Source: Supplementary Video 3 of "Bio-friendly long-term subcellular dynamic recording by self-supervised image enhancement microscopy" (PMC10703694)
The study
The authors train a neural network on noisy recordings alone to remove noise from fluorescence movies, and test it on cultured cells and other living samples filmed at low light.

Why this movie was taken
It tests the method on a long, fast, low-light recording. One living L929 cell (mouse fibroblast line) is filmed on a confocal microscope (×100 objective, 2% excitation power, about 7.5 frames per second). Green: TOM20-GFP, mitochondria. Red: SiT-mApple, Golgi. Blue: tagBFP-SKL, peroxisomes. Yellow, by elimination: WGA647, a dye used for migrasomes and membrane. No drug treatment is stated. The large panel is the cell; it appears to show raw data at the start and denoised data at the end, but where it switches is not known. The four plots at right are intensity profiles along the green and yellow lines; dashed is probably raw and solid denoised (not stated). Printed frame number and clock run from 1 to 13740 and 0 to 1828.52 s; playback ×40. Scale bar 10 µm.

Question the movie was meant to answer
What can be seen of the labelled organelles and membrane over about 30 min in low light, and how do raw and denoised images compare?

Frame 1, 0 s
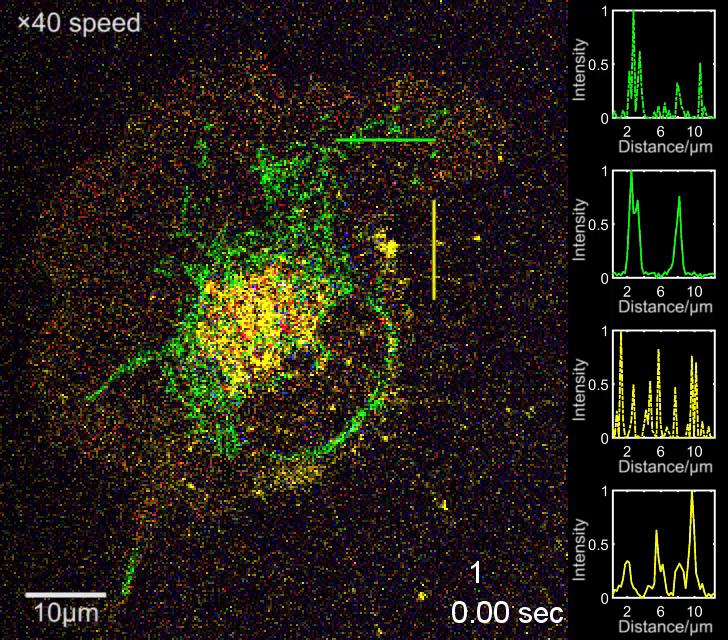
This is a single L929 fibroblast, a migratory cell whose organelles are kept in place and moved around largely by microtubule motors. TOM20-GFP sits in the mitochondrial outer membrane, SiT-mApple (a sialyltransferase) in the Golgi, and tagBFP-SKL is imported into peroxisomes. WGA binds surface sugars, so it marks plasma membrane, membrane the cell has taken up, and migrasomes, the vesicles that migrating cells leave on retraction fibres. The recording tests whether these can be followed for 30 minutes at light low enough to spare the cell.

At the start the cell is well spread and polarized around its centre. Golgi and WGA signals crowd together beside a dark oval that is probably the nucleus; the WGA there is probably endocytosed membrane, with some Golgi glycoprotein possible. Mitochondria surround this cluster, curve around the far side of the oval, and reach outward as thin strands, one lying in a narrow tail. The broad, faint lamella holds few mitochondria. WGA spots beyond the cell body could be migrasomes or debris; one frame cannot decide. Photon noise hides individual peroxisomes and breaks mitochondria into speckle, and the dashed profiles show scattered spikes where the solid ones keep a few distinct peaks.

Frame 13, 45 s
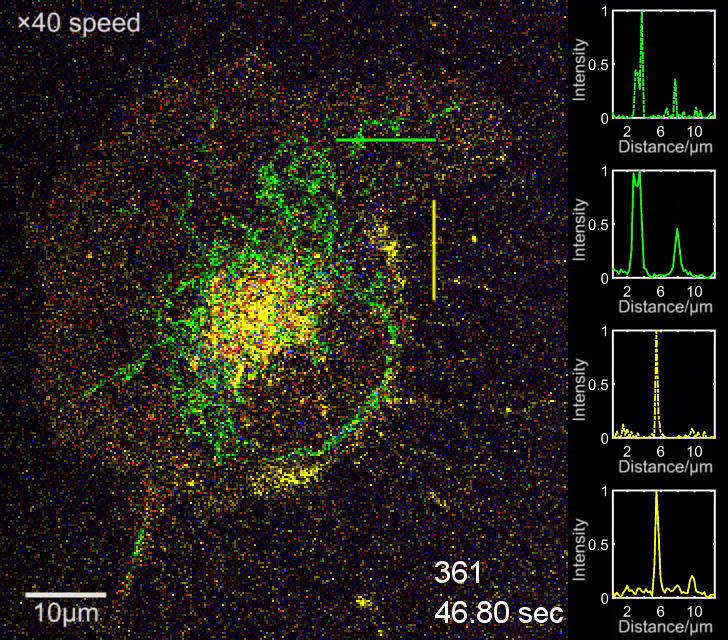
The mitochondrion in the narrow tail is moving toward the cell body: its cell-side end gains about 2 µm in 45 s and its outer end about 1 µm, gradually rather than in one jump. Dynein could be hauling it along microtubules, or the tail could be contracting and carrying it; about 0.05 µm/s is slow for uninterrupted dynein transport, so retraction or pauses are plausible. The WGA-labelled tail itself looks slightly thinner, which favours some contraction. Most other mitochondria only flex and rearrange locally: those crossing the profile line keep peaks near 3 and 8 µm, and the lamella edge shows no large advance.

The WGA spots outside the cell now separate into two kinds. Some appear at different places from frame to frame, so they are probably floating debris. Others stay on faint strands beside the cell, as expected of migrasomes on retraction fibres stuck to the substrate. A small WGA bead on one strand slides slowly toward the cell and, from about 30 s, lies under the profile line. That probably makes the 5.5 µm peak dominate; the 10 µm peak then looks weaker mainly because the profile is scaled to its maximum.

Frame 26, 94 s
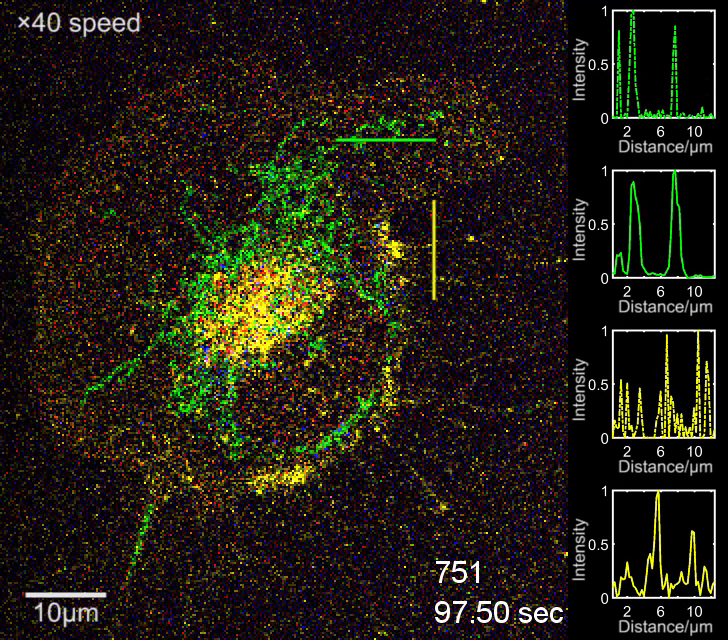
The mitochondrion in the tail keeps moving toward the cell body: its cell-side end gains nearly 3 µm while its outermost micrometre lags and begins to look separate from the rest, through a thin waist or a real break. The WGA-labelled tail narrows along its length, so tail contraction is under way, although the faster cell-side end suggests that dynein also pulls.

Near the nucleus, mitochondria are being reshaped. A loop beside the Golgi/WGA cluster tightens, and a thin strand that already reached straight into the lamella bows into an arc by about 94 s, perhaps pushed by motors or cytoskeletal flow. The arc around the presumed nucleus looks patchy in single frames, but neighbouring frames taken together keep it continuous, so low photon counts are a better explanation than fission.

The side of the cell opposite the broad lamella holds the fixed WGA strands, several of them ending in spots. This fits retraction fibres at a trailing side, although the cell has not visibly advanced. One migrasome candidate creeps about 0.5 µm toward the cell, and the bead on the same fibre moves the same way, so that fibre may be shortening under tension. The 10 µm WGA peak returns relative to the 5.5 µm one as the bead begins to leave the profile line. The dashed trace by now barely resolves either peak.

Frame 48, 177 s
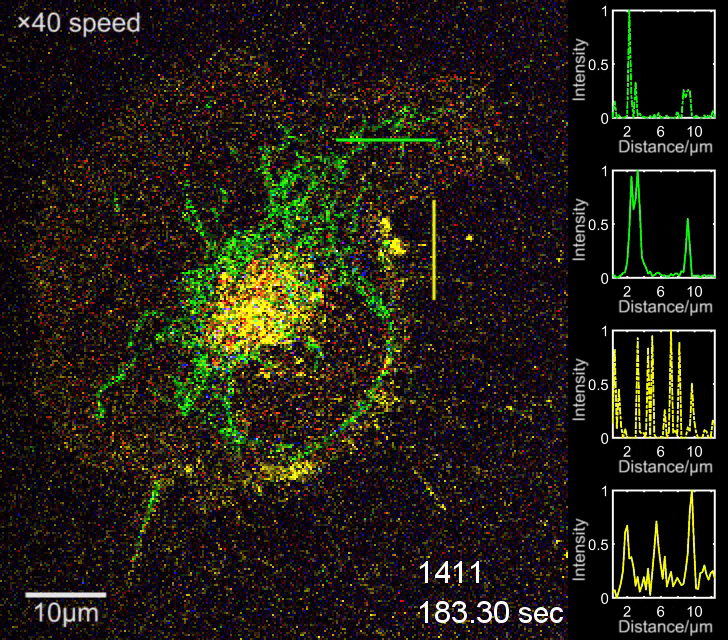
The tail is withdrawing and its mitochondrion moves in with it, faster than the membrane. The cell-side end gains about 3 µm in 86 s on the printed clock and the rear of its main body follows by about the same, so it is carried without stretching; a small outer piece lags behind by a micrometre or more. The WGA-labelled tail thins and its far end disappears, so contraction is real here, while the faster main body suggests added pull, perhaps by dynein.

In the lamella, a mitochondrion that reached out almost straight bends into a hook over tens of seconds, its tip staying well out. Probably motors or cytoskeletal flow push on parts of one flexible tubule. The arc reaching into the lamella from the perinuclear network has given way to short, straight strands. Along the mitochondrial profile, the outer peak wanders between about 7 and 9 µm.

The mitochondrial arc around the presumed nucleus stays nearly continuous, with no sign of fission.

WGA peaks persist near 2, 5.5 and 10 µm while their relative heights fluctuate, as expected of anchored fibres. Anchored does not mean inert: the bead on the 5.5 µm fibre continues to slide toward the cell at roughly 0.5 µm per minute. The cell still does not visibly advance.

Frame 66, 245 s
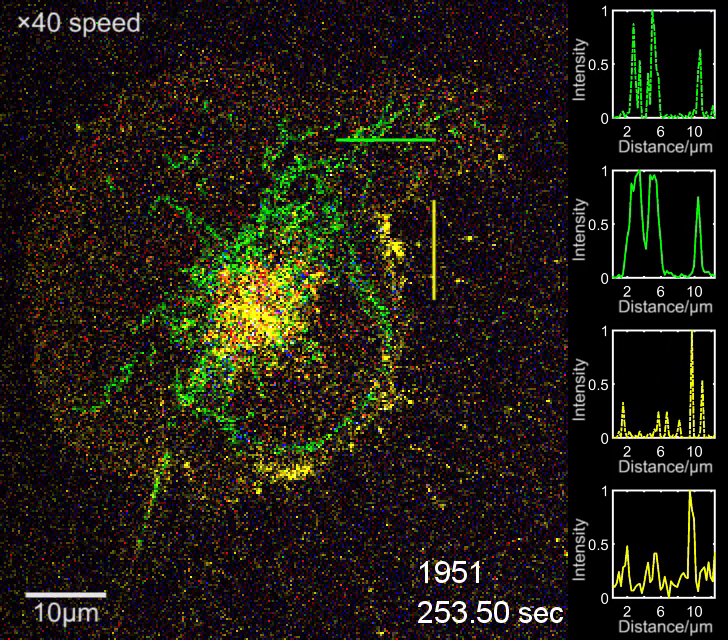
The lamellar mitochondria are spreading outward while the tail mitochondrion keeps coming in, so transport is local rather than one cell-wide flow. Along the mitochondrial profile, the outer peak drifts from about 9 to 10.5 µm, and the inner peak broadens and resolves into two, near 3 and 5 µm. Neighbouring tubules probably slide apart along separate microtubules; a tubule branching or splitting could look the same. The hooked mitochondrion stays bent for much of the interval, then its tip reaches 2-3 µm farther toward the cell edge, consistent with kinesin pulling.

In the tail, the cell-side end of the mitochondrion moves nearly 4 µm in 70 s and enters the cell body. The small outer piece follows by only about 2 µm, close to the pace at which the tail itself shortens. The tail's contraction could therefore carry the outer piece, while something faster, such as dynein, pulls the leading part.

The WGA peaks hold at 2, 5.5 and 10 µm, and the spot at the strand's end stays put, supporting substrate-anchored retraction fibres. The cell body does not clearly advance, but along part of the lamella the margin has crept outward by about 2 µm since the start, so the two sides behave differently.

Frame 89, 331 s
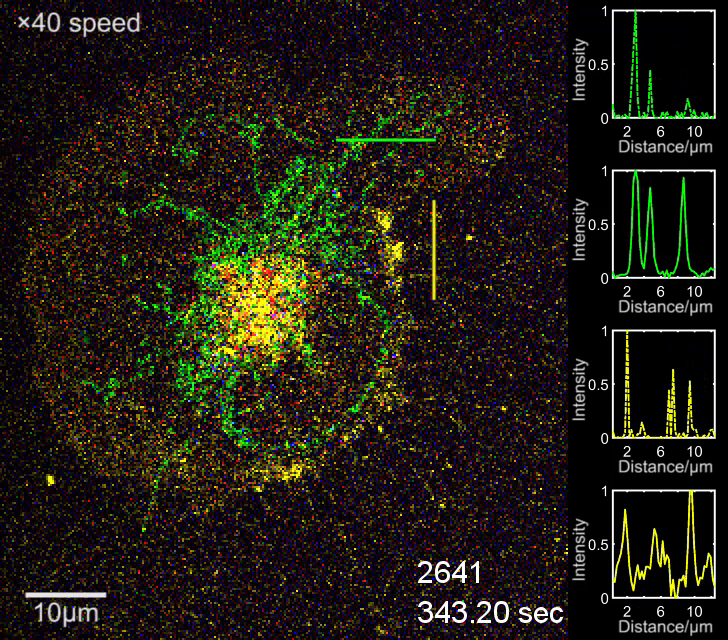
The lamellar mitochondria build a new structure: between about 304 and 343 s on the printed clock, a tubule rises from the perinuclear network toward the margin and lines up with pieces already lying there, so that together they form most of a large arch. Growth of one tubule along microtubules followed by fusion is likely, though contact without fusion would look the same. Another strand reaches 3-4 µm farther out, while the formerly hooked mitochondrion loses its straight extension and curls.

Elsewhere, movements reverse as often as they persist. Along the mitochondrial profile, the outer peak returns from 10.5 to about 8-8.5 µm within some 45 s, through a stage with two outer peaks, while the inner tubules split into several peaks and then settle near 3 and 5 µm. The outward drift I described was therefore not sustained spreading; probably flexible tubules shift back and forth under opposing motors.

The leading part of the tail mitochondrion curves as it enters the cell body, which hints at guidance along a bent microtubule. Its small outer piece follows by about 2 µm along the thinning tail, and the gap between the two widens to 2-3 µm.

WGA peaks at 2, 5.5 and 10 µm and the spot beyond them hold position, so the retraction fibres stay anchored, while part of the lamellar margin lies 2-3 µm outside its starting position.

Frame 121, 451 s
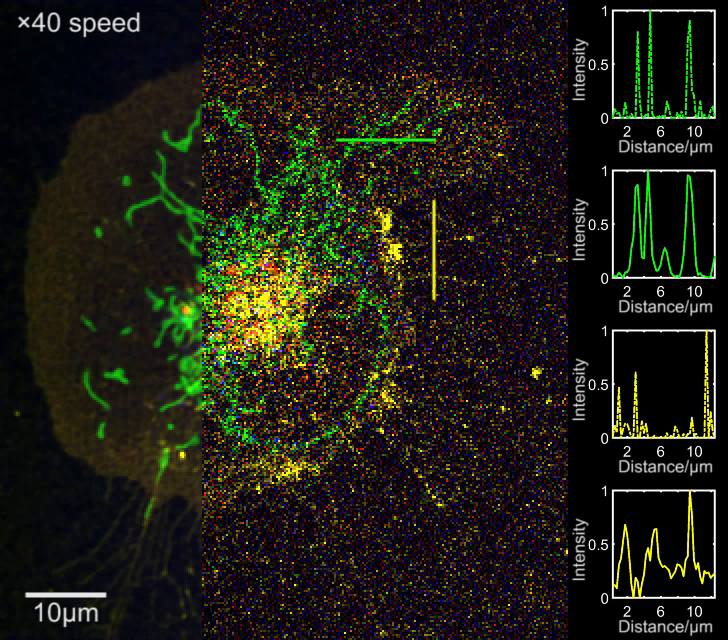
New activity can be followed only until about 425 s on the printed clock; after that the recording holds still while the denoised view sweeps across, so what newly appears is revealed rather than formed. Before the hold, the outer mitochondrial peak drifts again from about 8.5 to 9.5 µm and a small peak appears near 7 µm, more of the same back-and-forth tubule movement. The left limb of the new lamellar arch joins its crown, completing it by about 390 s. The outer piece of the tail mitochondrion draws in by another 1-2 µm at an unchanged, slow pace. The WGA peaks keep their positions.

The lamella now shows a smooth, convex margin, and its mitochondria are discrete: short rods, a few near-round ones and a branched tubule. The curled mitochondrion I followed is probably a curved rod beside a short branched one, so gaps and joins inferred from noise need caution.

Where I described a single narrow tail, the margin carries a fan of thin fibres, probably retraction fibres, with the outer mitochondrial piece in the strand that remains of the tail. The tail has thinned and shortened throughout the recording so far, so this side is withdrawing, leaving the mitochondrion to return along a process wide enough to hold it.

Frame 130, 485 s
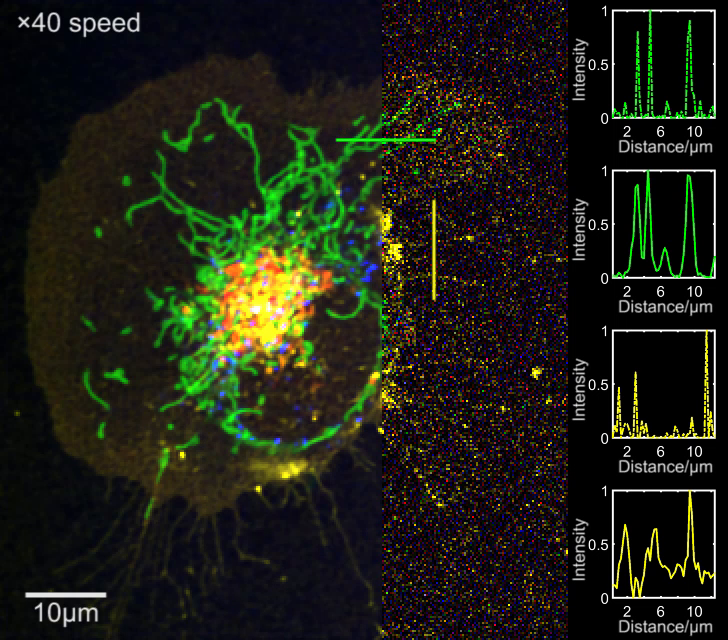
The cell is still held at one moment, with unchanged profiles, so this interval shows its organization rather than any new activity. Mitochondria near the centre form a dense network of long, branched tubules reaching toward one margin, unlike the short rods in the rest of the lamella. The large arch that assembled in the last two minutes before the hold belongs to this network and is a different structure from the bowed strand that shortened earlier.

SiT-mApple shows Golgi fragments around and among a WGA-rich core. Endocytosed membrane and Golgi probably both gather near the centrosome, where dynein would bring them, though no centrosome is labelled. Peroxisomes finally resolve as separate puncta among the mitochondria, with some along the perinuclear arc and a small cluster beside the nucleus. The arc is nearly continuous, supporting my reading that its gaps were not fission.

Retraction fibres extend along much more of the nucleus-side margin. Some branch, and a few carry WGA spots that are candidate migrasomes.

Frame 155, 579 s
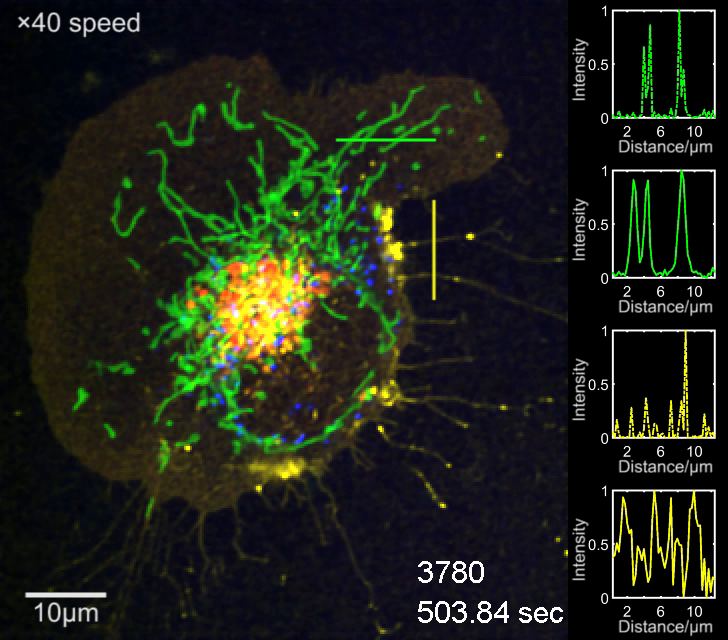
The mitochondrial network is fragmenting at its lamellar edge as soon as the cell resumes on the printed clock. The large arch, barely joined at its crown at 440 s, opens there within about 10 s; its long limb parts from the network at about 460 s, and by 504 s a hook, a branched piece and a short rod lie in its place. A branch reaching into the lamella leaves a detached, curved piece between 496 and 504 s. Fission is likely, probably by Drp1, though thin links leaving focus could look similar. The perinuclear arc now has a gap, which could be either.

The tail mitochondrion is in two pieces, with one inside the cell body and the other still out in the thinned tail. The outer one hardly moves in this interval, so its inward travel has paused.

The peroxisome cluster beside the nucleus has dispersed into separate puncta, probably moved by motors or cytoplasmic motion.

The whole nucleus-side margin carries retraction fibres that stay in place until about 500 s, several with fixed migrasome candidates. Two clear ones cross the WGA line at 5.5 and 10 µm. The weaker 2 µm peak stays at one position, so it probably marks a faint, short fibre beside the lobe.

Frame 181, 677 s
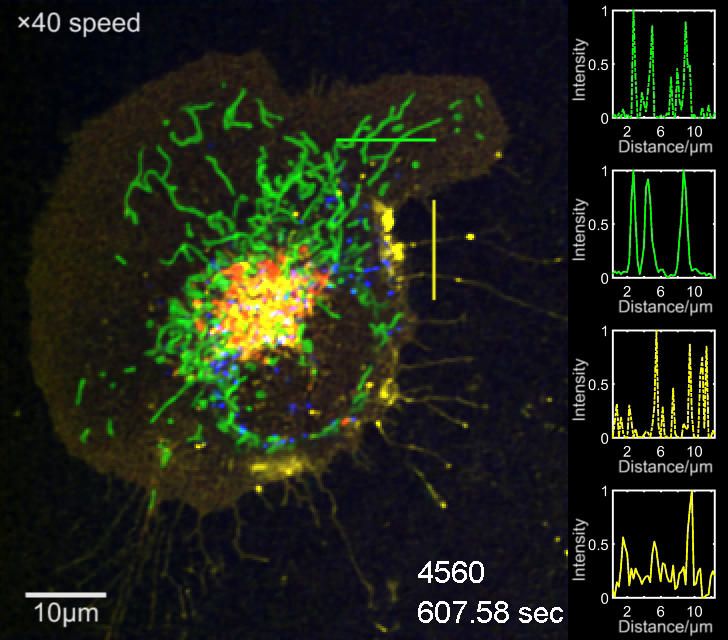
A retraction fibre gives way. Its far end carries a bright migrasome candidate that holds its place until about 500 s on the printed clock, then jumps about 1.5 µm toward the cell by 523-535 s as the fibre beyond it is lost; the spot fades and is gone by about 608 s. The fibre probably broke or lost its far anchor under tension, so the spot recoiled with the shortened remainder. In other migrating cells, retraction fibres do eventually break and set migrasomes free (PMC5674152). The neighbouring fibres stay anchored, including those at 5.5 and 10 µm.

Mitochondrial remodelling seems to run both ways, with fragmentation near the nucleus and probable rejoining in the lamella. The detached curved mitochondrion straightens and drifts toward the neighbouring branch, and by about 580-608 s the two look like one branched tubule. Mitofusins and OPA1 could have fused them, though overlap or contact would look the same without a test of shared contents. Meanwhile the perinuclear arc breaks into short pieces, most clearly from about 556 s, although a focus change could exaggerate this.

Peroxisomes regroup beside the Golgi/WGA core, so their earlier dispersal was reversible. The three tubules crossing the mitochondrial line barely shift. The outer tail mitochondrion resumes its slow withdrawal, coming in by about 1 µm, while the lamellar margin begins to draw back slightly.

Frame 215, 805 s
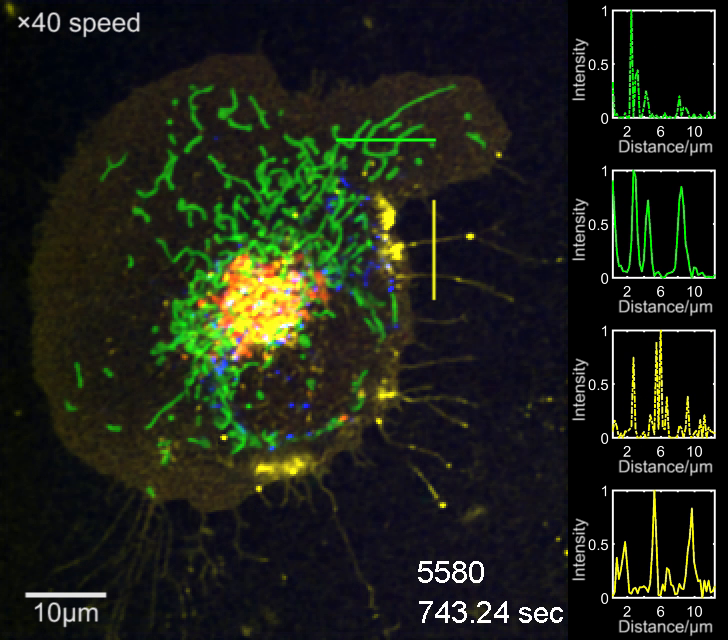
Fragmentation now dominates in the lamella. The branched tubule that had seemed to join its neighbour separates into short pieces, mostly after about 699 s on the printed clock, and one limb comes free and travels toward the margin by about 731 s. Across the lamella the number of separate pieces roughly doubles, from 7-8 to about 14, while their mean length halves to about 4 µm with no loss of total TOM20 area. That weakens my case for lasting fusion: brief fusion followed by Drp1-driven fission would fit, but so would two tubules touching and parting.

In the side lobe, a long mitochondrion instead extends, its tip reaching roughly 3 µm or more farther toward the margin between about 719 and 743 s. At about 0.1 µm/s, this is plausibly intermittent kinesin pulling. Along the mitochondrial profile, three tubules hold near 3, 4.5 and 8.5 µm while a fourth appears near 1 µm and slides off the line's start, so neighbours move independently.

The outer tail mitochondrion reaches the edge of the cell body. Its outer end comes in by more than 1.5 µm while its inner end barely moves, so it shortens to a near-round spot, probably by contracting, although tilt could add to this.

The WGA peaks and the remaining migrasome candidates stay fixed while debris drifts past, so most fibres remain anchored and the cell does not advance.

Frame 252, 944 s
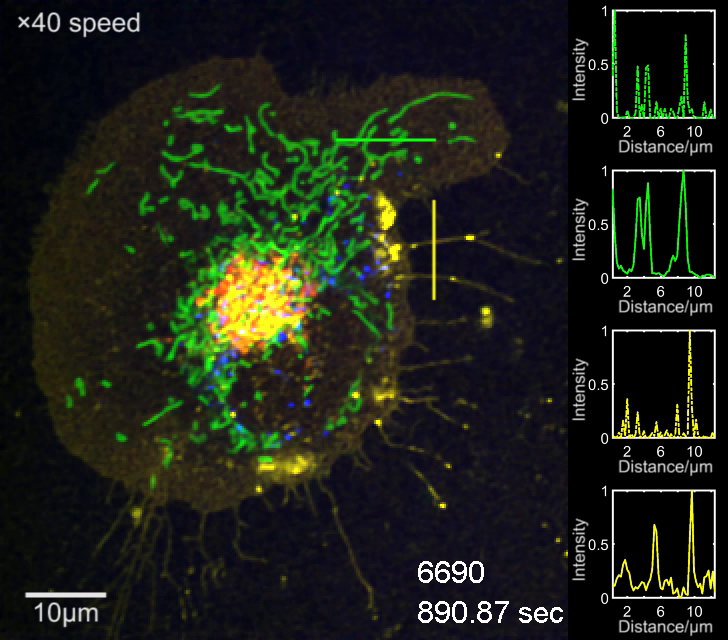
The mitochondria keep rearranging while the cell's outline stays put. In the side lobe, the mitochondrion that had extended almost straight slows: its tip gains only about 2-3 µm over 148 s on the printed clock and bows into an arch, probably steered by curving microtubules or pushed sideways by cytoskeletal flow. Its base parts from the network by about 843 s, leaving it as a free tubule, so fission or a lost thin link probably cut it off. In the lamella, a few longer tubules appear, some lying parallel to the margin, but most pieces remain short. Fusion or end-to-end alignment could each make the longer ones. Beside the perinuclear cluster, a tubule reaching outward becomes a free rod, consistent with fission, and the perinuclear arc thins again, though focus could contribute.

The outer tail mitochondrion passes into the cell body and looks like a short rod again, so its rounding was reversible. Its slow return has taken it from the thinning tail into the cell.

Retraction fibres hold, with WGA peaks near 2, 5.5 and 10 µm. A bright WGA pair appears beyond the margin, then shifts and changes orientation, so it is probably floating debris rather than newly formed migrasomes.

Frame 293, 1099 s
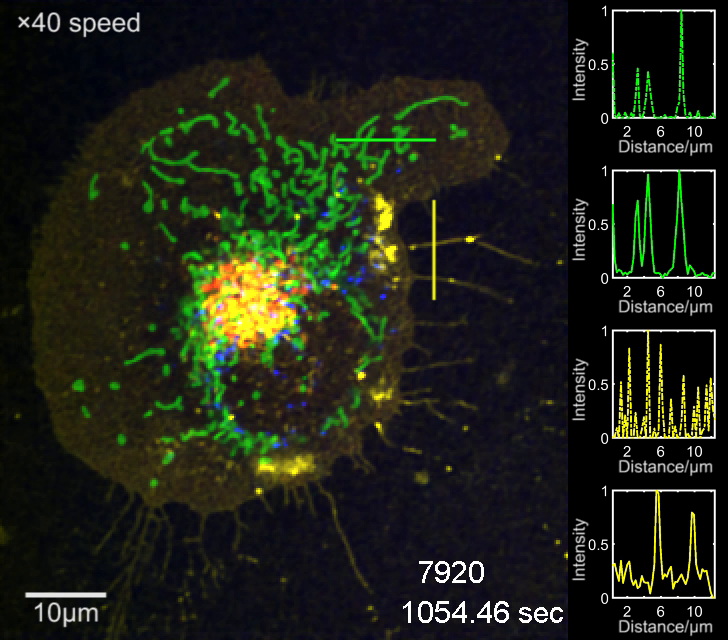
Another retraction fibre gives way, in two steps. The thick outer stretch beyond the nucleus-side margin, with a bright migrasome candidate at its tip, has lost its visible link to the cell but stays in place as a separate piece through about 1002 s on the printed clock. At about 1014 s the tip lets go, and by 1022 s the whole piece has folded back onto its own inner end as a ring-like WGA body some 4 µm from where the tip had been; it then stays there. Loss of the outer anchor and recoil of tensed membrane explain this best. Neighbouring spots stay sharp and fixed, so focus does not. Elsewhere, a long fibre under the nucleus sheds a bead from its far end by about 963 s and draws back. Retraction fibres can break into small vesicles called retractosomes (PMC11473597), but size and markers here do not identify one. The fibres crossing the WGA line hold, and the cell margin stays in place.

In the lamella, two tubules lengthen and meet at their outer ends, forming one long hairpin by about 979-987 s. It stays joined until about 1042 s, which favours fusion over passing contact, although its upper limb already shows gaps by 1054 s. Nearer the Golgi, tubules look shorter and more scattered, so fission may continue there. The side-lobe mitochondrion has essentially stopped extending.

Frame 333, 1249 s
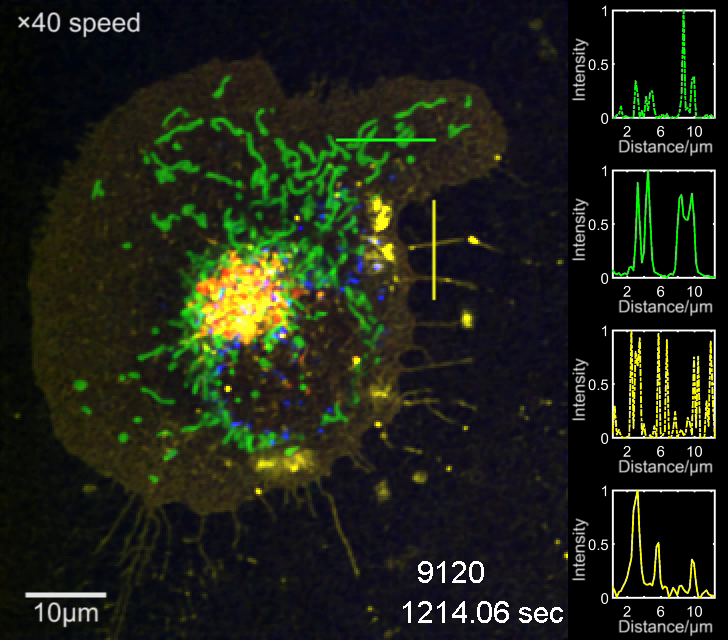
Two more fibres shorten at their far ends. The stretch beyond the migrasome candidate on the 5.5 µm fibre is intact until about 1162 s on the printed clock, then loses most of its length by 1214 s, leaving small beads near its old tip; the candidate shifts about 0.4 µm outward as this happens, perhaps gathering the collapsing membrane. The 10 µm fibre's far end also draws back. Their near parts hold, so the profile peaks persist. The fibres probably break under tension, although local detachment is possible. Bright WGA bodies that drift past are probably debris; one lodges briefly at a fibre tip at 1210-1214 s, when a sudden 3 µm peak also appears.

The fused-looking lamellar mitochondrion comes apart in steps. Its hooked end parts from the lower limb at about 1138 s, and the lower limb holds until about 1186 s before separate, wavy pieces lie in its place by 1194-1214 s. Fission, probably by Drp1, is likely, although thin connections could have left focus. In the side lobe, the arched mitochondrion sheds its distal tip by about 1146 s. Beside it, one curls into a loop-like form, which probably explains the outer profile peak splitting to 8.5 and 10 µm without requiring division. The cell does not advance.

